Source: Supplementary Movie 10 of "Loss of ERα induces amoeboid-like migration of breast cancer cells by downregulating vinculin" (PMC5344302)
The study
The authors change the levels of ERα and of vinculin, a focal adhesion protein, in human breast cancer cell lines, and test how this affects adhesion, shape, movement and spread, in culture and in mice.

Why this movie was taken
It is one of five example movies tied to the comparison of control MCF-7 cells with MCF-7 cells whose vinculin gene was deleted by CRISPR/Cas9. Cells were sorted into classes mainly by the size of their protrusions (under 2 µm or not) and their lifetime (under 2 min or not). The caption does not say which of the two cell groups is shown. Cells were embedded in Matrigel, with serum-containing Matrigel as a chemoattractant to the right of the observation point. Single panel, label-free phase holographic imaging (HoloMonitor M4, ×40 objective); in this method grey level generally reflects optical thickness, not a fluorescent marker. Methods give one image every 2 min, played at 15 frames per second. No clock or scale bar is visible in the frames supplied.

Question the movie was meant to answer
What protrusions, if any, does the cell make in 3D matrix, how large and long-lived are they, and does the cell's shape or position change?

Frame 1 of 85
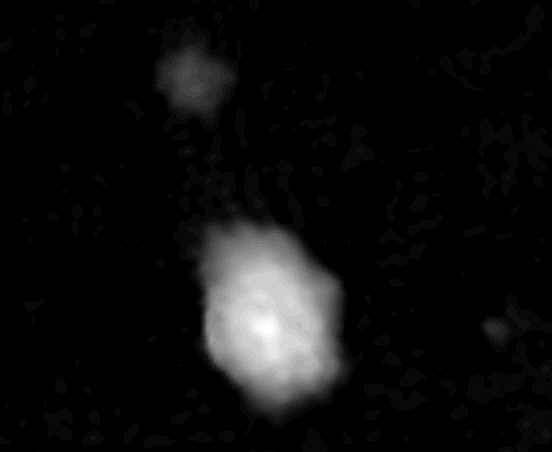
The system is an MCF-7 breast cancer cell, from an oestrogen receptor-positive, epithelial line, enclosed in Matrigel, a gel rich in laminin and collagen IV. To move through such a matrix, a cell pushes out its edge by actin polymerization, or by pressure-driven blebbing where membrane detaches from the cortex. Integrins then grip the matrix, and talin and vinculin couple them to actin so that myosin II can pull. Vinculin strengthens that link under load, so deleting it could change how long protrusions last and whether they produce traction. The caption does not say whether this cell has vinculin, and a serum source on one side offers a directional cue.

At the start the cell is compact and slightly elongated, with no long, thin extension. Its optical thickness peaks near the centre, probably where the nucleus and dense cytoplasm overlap, and falls off toward a thinner end and a few blunt corners, two of them on the side facing the serum. These corners could be early protrusions, blebs or simply a moulded outline; one frame cannot give their lifetime or show polarity. The faint, separate body nearby may be a cell fragment or an out-of-focus cell.

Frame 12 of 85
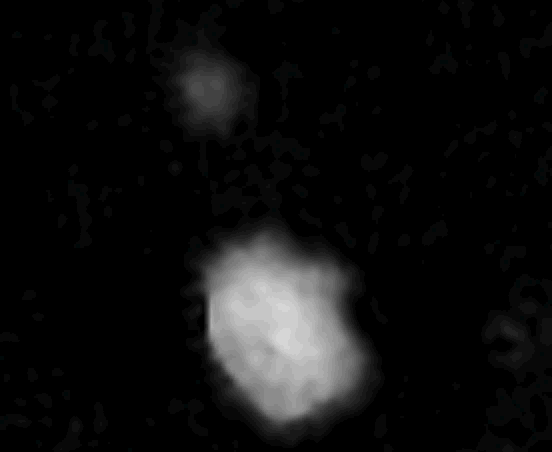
The cell is remodelling its edge without clearly travelling. Its thinner end shortens mostly within about 4 minutes early in the interval (frames 3 to 5), making the body broader. Over the same minutes the single central peak of optical thickness gives way to two weaker ones and then a flatter plateau. Cytoplasm was probably drawn back by actomyosin contraction as the cell or its nucleus reoriented; a tilt in depth could look similar.

The two serum-facing corners now read as blunt lobes with a shallow bay between them, and they remain recognisable for most of the 22 minutes, while a small peak at the thinner end varies in height. Individual blebs typically retract within a minute or two, so this persistence favours actin-supported lobes, although repeated blebbing at the same sites could be missed at 2-minute sampling. The opposite flank stays smooth. The faint neighbouring body shifts similarly, so the cell's small displacement is not good evidence of migration toward serum.

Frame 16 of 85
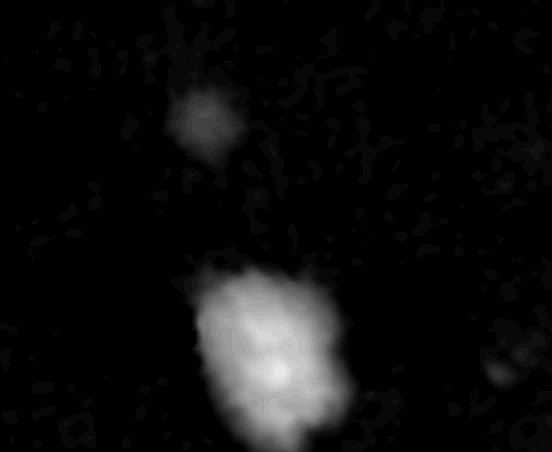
The cell is redistributing its mass and reshaping its edge in place. Its optical thickness, a broad plateau at frame 12, resolves into two maxima by about frame 14, and the one farther from the neighbouring body then strengthens into a compact peak. Dense cytoplasm or the nucleus has probably shifted or rounded up there as cortical tension changed, though a tilt in depth could also lengthen the optical path.

The serum-facing bay fills over the first 2 to 4 minutes and is distinct again at frame 15. A small particle in the field blurs as the bay fills and sharpens as it returns, so focus may explain that part. At frame 16 the bay is shallow while the particle stays sharp, so some of the reshaping is probably real. Stable actin-supported lobes and repeated small extensions or blebs both remain possible. A notch has deepened beside the far pole, setting it off as a blunt lobe, but that pole now leaves the field, so its length cannot be judged.

The neighbouring body shifts by about as much in the same direction, so the displacement is mainly drift of the gel or stage, not migration.

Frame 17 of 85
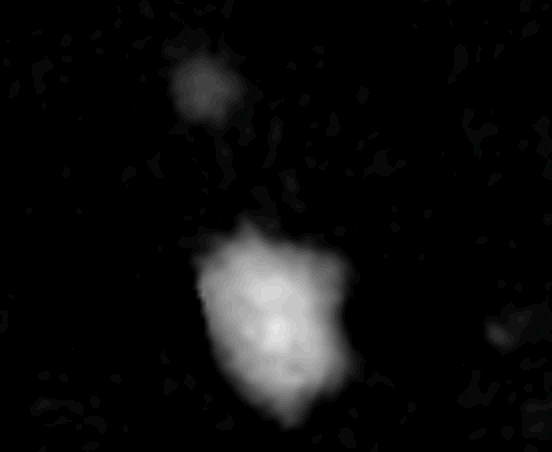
The cell is pushing out several parts of its edge within one 2-minute step, while its interior stays nearly unchanged. A low bump on the end facing the neighbouring body has sharpened into a short, tapered protrusion. The serum-facing corner nearest that end also extends slightly, which deepens the bay again. Its narrow, pointed form suits local actin polymerization better than a rounded bleb, but this contrast cannot show actin or adhesions. Because edges grow both toward the serum and away from it, there is no clear polarity.

The far pole, back in view, is a short taper rather than a long extension, and the notch beside it has largely filled. That notch was therefore short-lived. The two optical-thickness maxima keep their spacing, with the stronger one slightly weaker, so the dense cytoplasm or nucleus has probably not moved much.

The cell, its neighbour and a small particle all jump together, which is a field shift, not migration. Later frames must show whether the new tip outlasts 2 minutes.

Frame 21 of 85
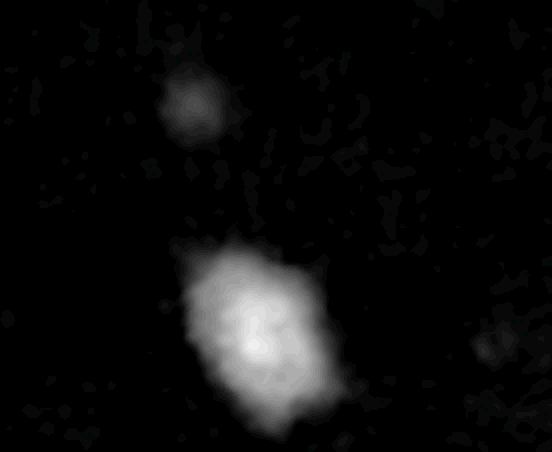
The cell is cycling its edge through brief extensions while one serum-facing corner holds. The short tip toward the neighbouring body broadens within 2 minutes and is gone by 4, sharpens again at frame 20, then disappears. The nearer serum-facing corner and the bay beside it follow the same rhythm. Local actin growth followed by contraction probably explains this, but the recurrence weakens my earlier reading of the tip as simple outgrowth. The particle stays sharp throughout, which argues against focus; a slight roll or tilt of the cell could still reveal and hide the same thin edge, since the field returns close to its frame 17 position at frame 20.

The farther serum-facing corner is present throughout these 8 minutes and ends as a faint, tapered extension, the best candidate here for a longer-lived protrusion. The two optical-thickness maxima join into a ridge weighted toward the far pole, suggesting dense cytoplasm or the nucleus has shifted or tilted. Cell and neighbour still move together, so protrusion has not become visible migration.

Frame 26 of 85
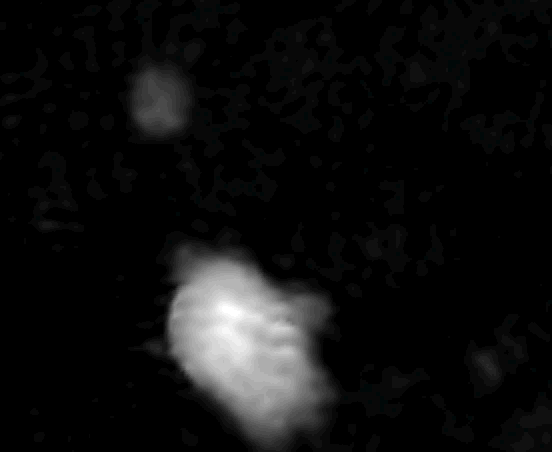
The cell pushes out a distinct lobe toward the serum, its clearest protrusion so far. The serum-facing corner nearer the neighbouring body strengthens at frames 23 and 24, with a concave flank below it, flattens at frame 25, then projects within one 2-minute step as a blunt, optically thin lobe. It reaches roughly a quarter of the cell's width, so it probably exceeds 2 µm if this is a typical MCF-7 cell. Its sudden, rounded, cytoplasm-poor form fits a pressure-driven bleb or a broad actin-driven lobe; how it retracts would help tell them apart.

The farther serum-facing corner remains but ends blunter, weakening its case as a growing extension. A thin flap persists beside the end facing the neighbour, so protrusion is still not confined to the serum side. Stripes across the cell are probably interference, not actin bundles, and obscure changes in its interior. Cell, neighbour and particle no longer shift equally, so gel deformation or independent motion is possible, but the cell body shows no clear advance toward serum.

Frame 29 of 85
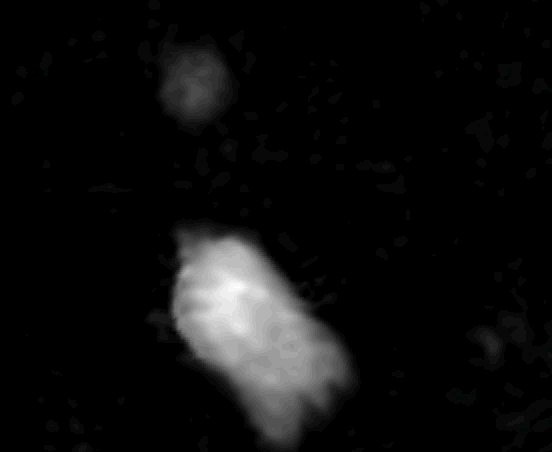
The cell withdraws its serum-facing lobe and shifts its edge activity to the far end. Two minutes after frame 26 the lobe still stands out, now tapered and filled with thicker cytoplasm. It shrinks to a low shoulder by frame 28 and is gone by frame 29, leaving a nearly straight flank. It therefore lasted more than 2 but less than 8 minutes. Its persistence, filling and tapering favour an actin-supported lobe over a single bleb; probably it lacked lasting adhesion and myosin contraction pulled it in.

As it withdraws, the far end lengthens and divides into several short, tapered lobes with notches between them, and the adjoining half becomes optically thinner. The thickest region, probably nucleus and dense cytoplasm, stays behind in the other half, so the cell spreads its edge without moving its bulk. The thin flap toward the neighbour persists.

The neighbouring body moves erratically back and forth relative to the cell, making it a poor reference; against the particle, the cell shows no clear migration.

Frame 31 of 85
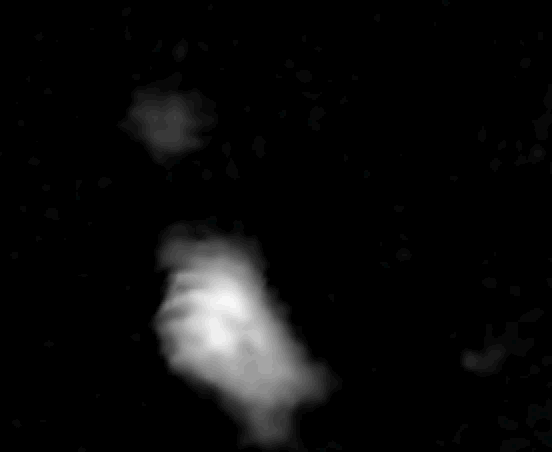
The cell now spreads its edge at the end facing its neighbour while the far end draws in. The thin flap there widens across most of that end within 2 minutes, then deepens into a broad, optically thin cap by frame 31. Since the flap has been present since frame 26, it has lasted about 10 minutes, making it a stronger candidate for a long-lived protrusion than the lost serum-facing lobe. Actin-driven spreading of a thin sheet probably explains it, though tilt could expose more of the same edge.

At the far end, the small middle lobe merges or retracts, leaving a blunt serum-facing corner and a narrower, thinner lobe close to the field border. The thick region splits into two stronger maxima, which may reflect dense cytoplasm gathering as that end contracts. The ribbed flank away from serum could be folded membrane, but interference remains likely.

Its bulk shifts roughly with the particle, so this exchange of protrusions produces no clear migration.

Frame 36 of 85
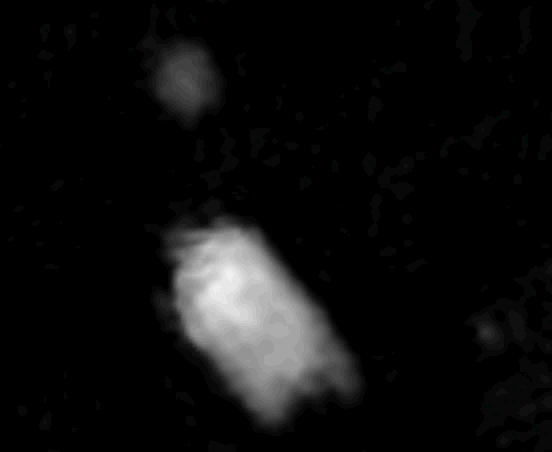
The cell withdraws its cap toward the neighbour and refills its far half, so for the first time both ends change in the same direction. The cap is largest two minutes into the interval, narrows over the next four, and by frame 35 only faint wisps remain at one corner. Counting from the thin flap at frame 26, it lasted roughly 16 minutes, so it was long-lived but not permanent. Myosin-driven retraction after adhesion loss is probable, though tilt remains possible.

Meanwhile the far end's thin lobes fill and merge into a broad, blunt front by frame 34, then separate into two tapered lobes by frame 36, one extending toward the serum side. Optical thickness becomes more even along the cell, suggesting cytoplasm flowed into that half. The stripes that reappear at frame 35 and fade again support interference over folded membrane.

The thickest region still shifts about as much as the particle, so this resembles the start of a migration step, but the cell body has not clearly moved.

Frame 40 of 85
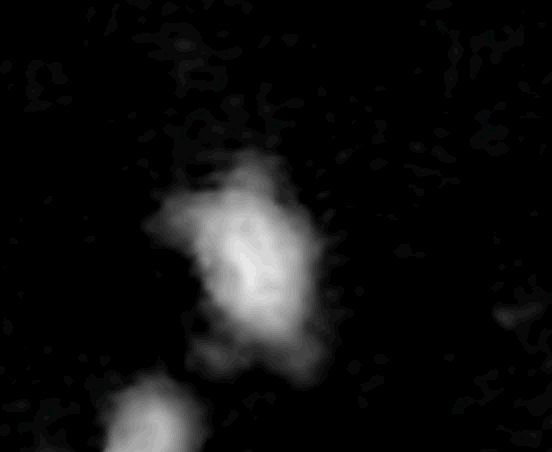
The cell contracts its bulk and reverses its reach, so the migration step I suggested at frame 36 is not completed. Between frames 37 and 38, within 2 minutes, its middle rounds up and becomes much optically thicker, while the far half empties to two narrow lobes. At the same time two thin lobes emerge at the neighbour-facing end. The particle stays sharp, so focus is an unlikely cause. Actomyosin contraction probably drove cytoplasm inward and forward, with actin growth extending that edge, though tilt could add to the change.

Both new lobes persist to frame 40, at least 4 minutes, and probably exceed 2 µm; one points away from serum. In the last 2-minute step much changes at once. The peak falls, faint remnants are left at the far end, the old neighbour disappears, and a second body moves in by more than its own width. The cell's thickest region also jumps toward the old neighbour's end by about a quarter of the cell's width relative to the particle. Epithelial crawling is far too slow for all this together, so a disturbance of the gel or fluid, a roll, or refocusing is likelier than migration.

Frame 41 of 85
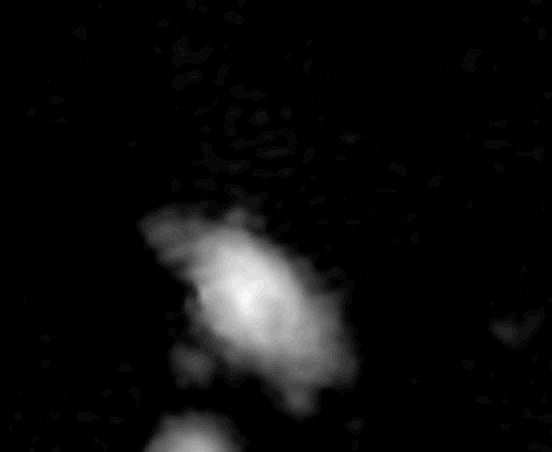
The cell switches its reach within 2 minutes, swinging its long axis round into a diagonal. The lobe in line with the body at the old neighbour's end collapses to a small nub, while its partner pointing away from serum persists, now for at least 6 minutes. At the far end, the faint serum-side remnant fills into a broad lobe with a short tip below it. This lobe reaches toward serum by about a quarter of the cell's width, probably over 2 µm.

The interior condenses into one thicker peak, so contraction around the nucleus may be pushing cytoplasm into the new lobe while actin widens it. A roll or tilt of the whole cell could give part of the same change. The other far-end remnant now looks nearly detached, either joined by a neck too thin to resolve or left as a fragment.

Relative to the particle, the thickest region moves back by about a sixth of the cell's width, undoing most of the jump at frame 40. Neither step therefore counts as migration. The second body moves sideways independently, which fits passive drift.

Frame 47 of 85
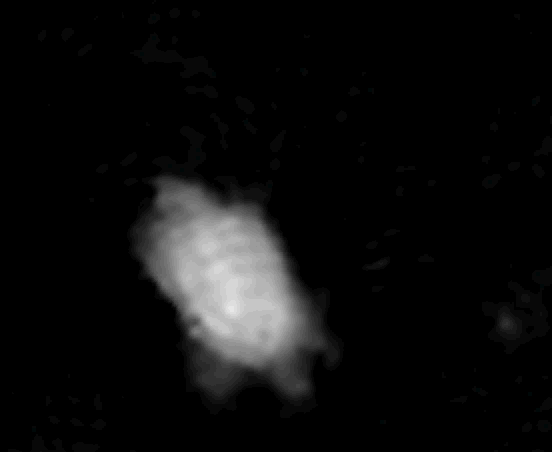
The cell extends toward serum, then gives that reach up. The broad serum-side lobe at the far end lengthens to a narrow-based arm by frame 44, then collapses to a short stub within 2 minutes. It lasted roughly 6 to 10 minutes, so it was long-lived and probably over 2 µm. As it shortens, the densest region moves toward the far end and then flattens along a more upright body. Myosin-driven retraction after adhesion failed, with cytoplasm flowing back, is the likely cause; a roll or tilt could add to it.

The lobe pointing away from serum broadens, thickens and largely merges with the body. The nearly detached remnant regains a visible neck at frame 42 and persists as a thin lobe, so my fragment suggestion was probably wrong. With the tip beside it, it leaves two far-end lobes flanking a bay, both present for at least 12 minutes.

Relative to the particle, the cell gains no ground toward serum. The stripes at frame 47 are probably interference.

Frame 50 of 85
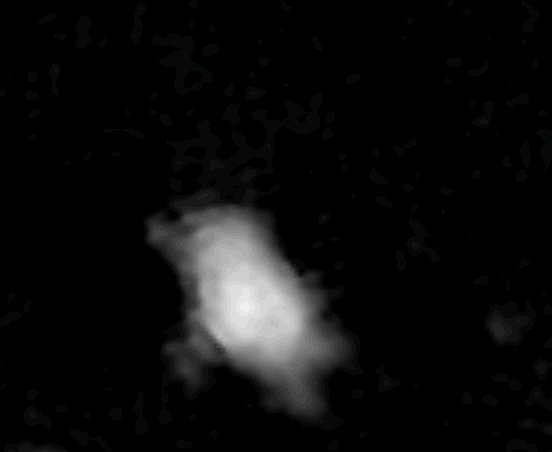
The cell is polarizing toward its far, serum-side corner, drawing the opposite end in as that corner grows. Over the first 4 minutes its dense interior narrows and gathers into a compact peak in the far half, while the neighbour-facing end thins into two lobes. In the last 2 minutes one lobe collapses and the other, pointing away from serum, is pared to a narrow taper. Myosin contraction at this end probably drives cytoplasm forward, helping actin fill the growing front, though tilt could contribute.

The far tip and the regrowing serum-side stub broaden toward each other, while the other far-end lobe is left splayed beside the flank on a thin neck. Both far-end lobes have now lasted at least 18 minutes. Short spikes along the serum-facing flank at frame 49 mostly fade by frame 50.

Relative to the particle, the bulk moves toward serum by about a sixth of the cell's width as the rear retracts. This is the best hint so far of a migration step, but it only regains ground lost between frames 41 and 47, so it must persist to count.

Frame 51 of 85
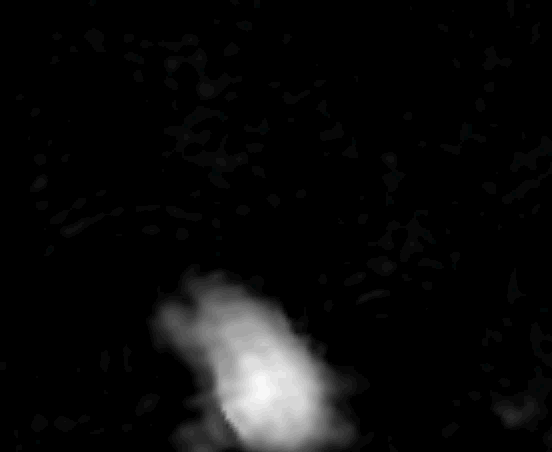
The cell re-extends its rear, so the retraction that made frame 50 look like a migration step has not held. Within 2 minutes the neighbour-facing end regrows a thin, blunt lobe about where one had just collapsed. The narrow taper pointing away from serum fills into a rounded lobe, with a clear notch between the two. Renewed actin growth, with cytoplasm flowing back as rear contraction eased, probably explains this. However, the whole field jumps over the same step, so a change in focus or tilt could have re-exposed a thin edge that never fully withdrew.

The dense interior thickens and broadens slightly, but relative to the particle its peak hardly moves, so the bulk gains no clear ground toward serum. The serum-facing flank keeps its short irregular projections, and the splayed far-end lobe is still partly visible, now at least 20 minutes old. The far tip has left the field, so whether the front kept growing cannot be judged.

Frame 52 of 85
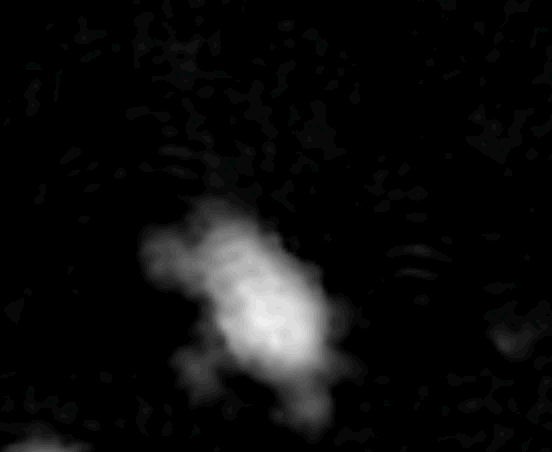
The cell is reaching out from both ends at once, so it is spreading its edge rather than polarizing. The lobe pointing away from serum swells into a rounded head on a slightly narrower base and extends a little farther from the dense interior. The neighbour-facing lobe beside it also persists, though faint. Both survive another large field shift, which favours real re-extension at frame 51 over a thin edge merely brought back into view. Cytoplasm probably flowed into the rounded head as local actin or cortical pressure pushed it out.

The far end, back in view, still bears a blunt tip and the splayed lobe on its thin neck, now at least 22 minutes old and among the cell's longest-lived protrusions. Low, faint bumps remain on the serum-facing flank. The dense peak weakens and broadens as cytoplasm spreads or the cell tilts. Relative to the particle, the peak shifts only slightly toward serum, too little to count as migration while the rear stays extended.

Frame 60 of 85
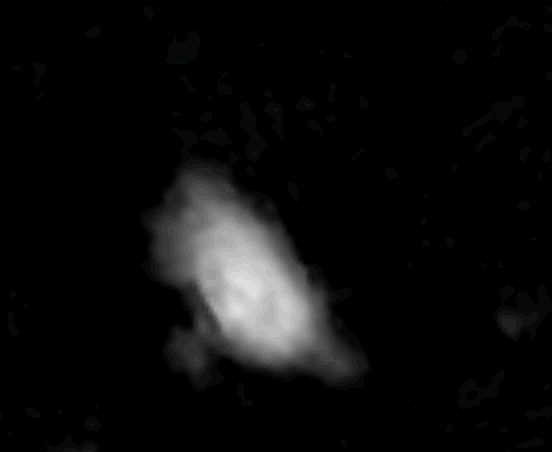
The cell exchanges its far tip for a new arm on the serum side while the opposite end keeps cycling. Between frames 53 and 55, within 4 minutes, a broad, optically thin lobe spreads from the far, serum-side corner. It separates from the old tip by frame 57, then tapers and persists for at least 10 minutes. The old tip, about 36 minutes old, shrinks away by frame 60, so local actin growth at one site and contraction at the other probably moved cytoplasm between them.

The rounded lobe pointing away from serum extends, broadens into a sheet, then mostly collapses between frames 56 and 57. A wide flap reappears there as the neighbour-facing end lengthens, so this side does not become a lasting retracted rear.

The splayed lobe survives, now about 38 minutes old. The dense interior spreads into a longer plateau which, relative to the particle, gains no ground toward serum. Long-lived protrusions are still not producing net migration, perhaps because they transmit little traction or pull against each other.

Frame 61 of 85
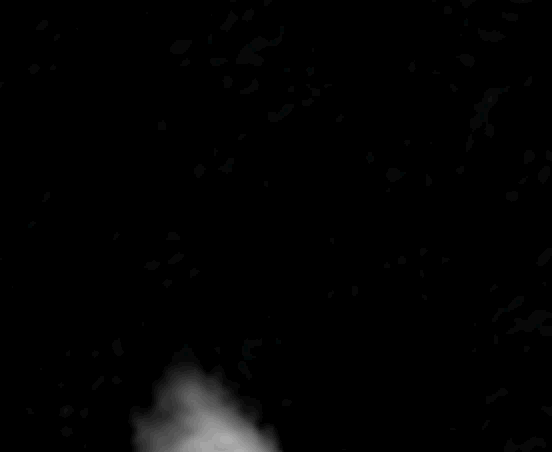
The cell keeps most of its shape at the end facing its old neighbour, while nearly everything else leaves the field. In this 2-minute step the visible end moves by more than half a cell length. Crawling is very unlikely to carry an epithelial cell that far so quickly, and the two corners of this end shift together almost unchanged, so this is almost certainly a stage or gel shift. The particle is also out of view, so true displacement cannot be measured.

The flap pointing away from serum persists, so it outlasts one sampling interval at least. The neighbour-facing tip narrows from a blunt end to a taper, and the nearby serum-facing flank gains a few small, optically thin points. Local actin-driven ruffling with slight contraction of the tip would explain this, though a focus change during the shift could too. The new serum-side arm and the splayed lobe are hidden, so their lifetimes cannot be extended here.

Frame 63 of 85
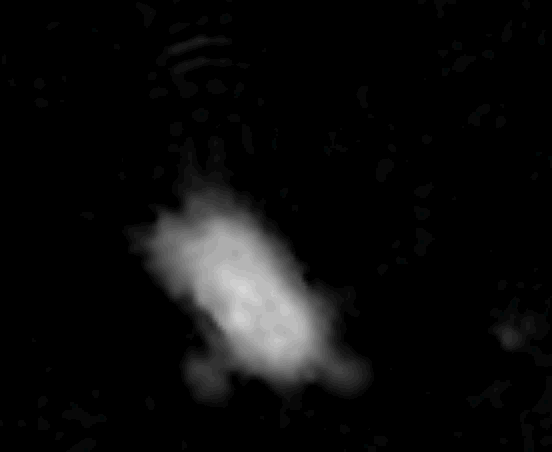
The cell keeps its far-end protrusions through the large field shift while it spreads the opposite end again. As the whole body comes back into view, two thin, rounded lobes still flank the blunt far end. If these are the same structures seen at frame 60, the splayed lobe is now about 44 minutes old and the serum-side arm at least 16, though both were hidden for two frames. Protrusions this durable probably have an actin core, and possibly some grip on the matrix, but neither is visible here.

The tapered neighbour-facing tip broadens within 2 minutes, then carries a thin cap by frame 63. The adjacent flap, pointing away from serum, becomes more ragged, with short points. Renewed actin growth is likely, though a focus change could contribute.

The particle reappears only now, and the cell lies at almost the same distance from it as at frame 60. The excursion was therefore a stage or gel shift, and the cell made no measurable net migration across these 6 minutes. Its dense interior forms a long, uneven plateau, without compact polarization toward serum.

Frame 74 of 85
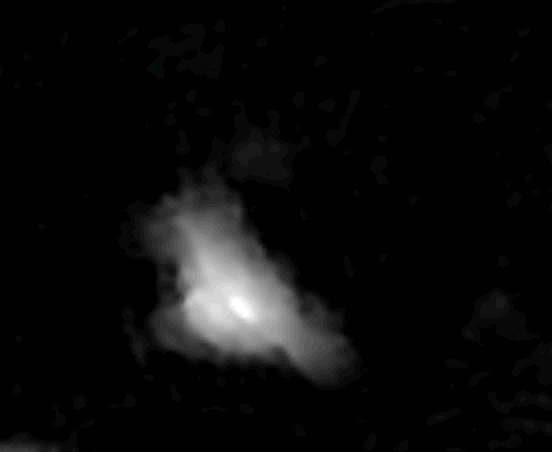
The cell stretches between opposing arms without clear migration. Its neighbour-facing tip first rounds up as the flap pointing away from serum narrows to a lobe. That lobe fills into a thick arm by frame 69 and persists to frame 72. Opposite, the serum-side arm broadens, then tapers; it is now about 38 minutes old, so both are long-lived, probably actin-supported, and may pull against each other. By frame 73 the first arm thins while the neighbour-facing end regrows a short tip, probably by local contraction and renewed actin growth.

At frame 74 the interior becomes a sharp peak and the splayed lobe, about 66 minutes old, blends into a thin shelf. The particle blurs in that frame, as it did with a similar peak at frame 58, so focus explains this better than contraction. The ring around a thinner patch from frame 67 to 73 could mark a nucleus or vacuole, weakening my equation of optical peaks with the nucleus.

A faint new body enters from the serum side at frame 67 and drifts past the neighbour-facing end, covering more than a cell length in 14 minutes, so loose or fluid space probably lies nearby. Relative to the particle, the cell's bulk gains little ground toward serum.

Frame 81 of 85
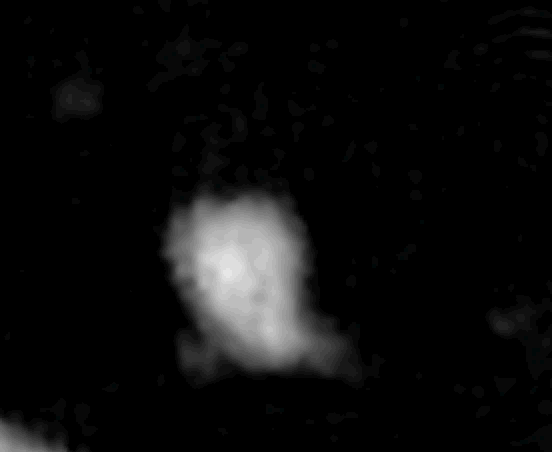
The cell draws its ragged end and long arms into a compact, blocky body. The sharp peak of frame 74 spreads into a broad plateau within 2 minutes, just as the particle sharpens, which supports focus rather than a contraction and its release. The ragged neighbour-side end first fills as a broad arm pointing away from serum (frames 75 to 77), then is absorbed as the body turns more upright by frame 79. Cortical tension probably pulled that edge in, although a roll could help.

The serum-side arm persists but tapers, then thins to a faint stub, at about 52 minutes. The splayed lobe separates again from the shelf and is now about 80 minutes old. The small thin patch returns, sharpest at frame 79, then shrinks; its size favours a vacuole over a nucleus, tentatively.

Relative to the particle, the bulk still gains no clear ground toward serum. The faint body that came from the serum side lingers near the cell, then moves away by more than half a cell length between frames 77 and 79, probably passively.

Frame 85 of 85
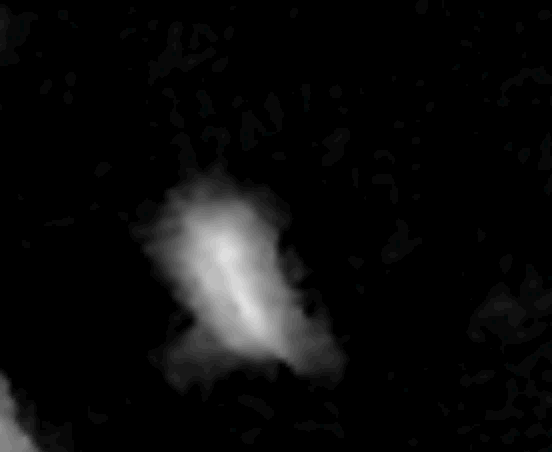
The cell ends the movie spreading a ragged edge away from serum while its bulk stays put. Frame 84, with a sharp particle, is best compared with the similarly sharp frames just before the blur (80 and 81). Over that time the flap at the neighbour-facing end grows into two thin lobes split by a notch, and the serum-side arm shortens slightly. Local actin growth and contraction probably continue at opposite sites.

The dense ridge and broad far-end fringes appear when the particle blurs (frames 82, 83 and 85), and the plateau returns when it sharpens. Focus therefore probably explains this alternation, as it did the peak at frame 74, rather than contraction or cytoplasmic flow.

The splayed lobe has now lasted about 88 minutes and the serum-side arm about 60. Both far outlast 2 minutes and probably exceed 2 µm, yet relative to the particle the cell has not clearly advanced toward serum. Poor traction or opposing pulls could explain this, but the movie cannot reveal vinculin status.

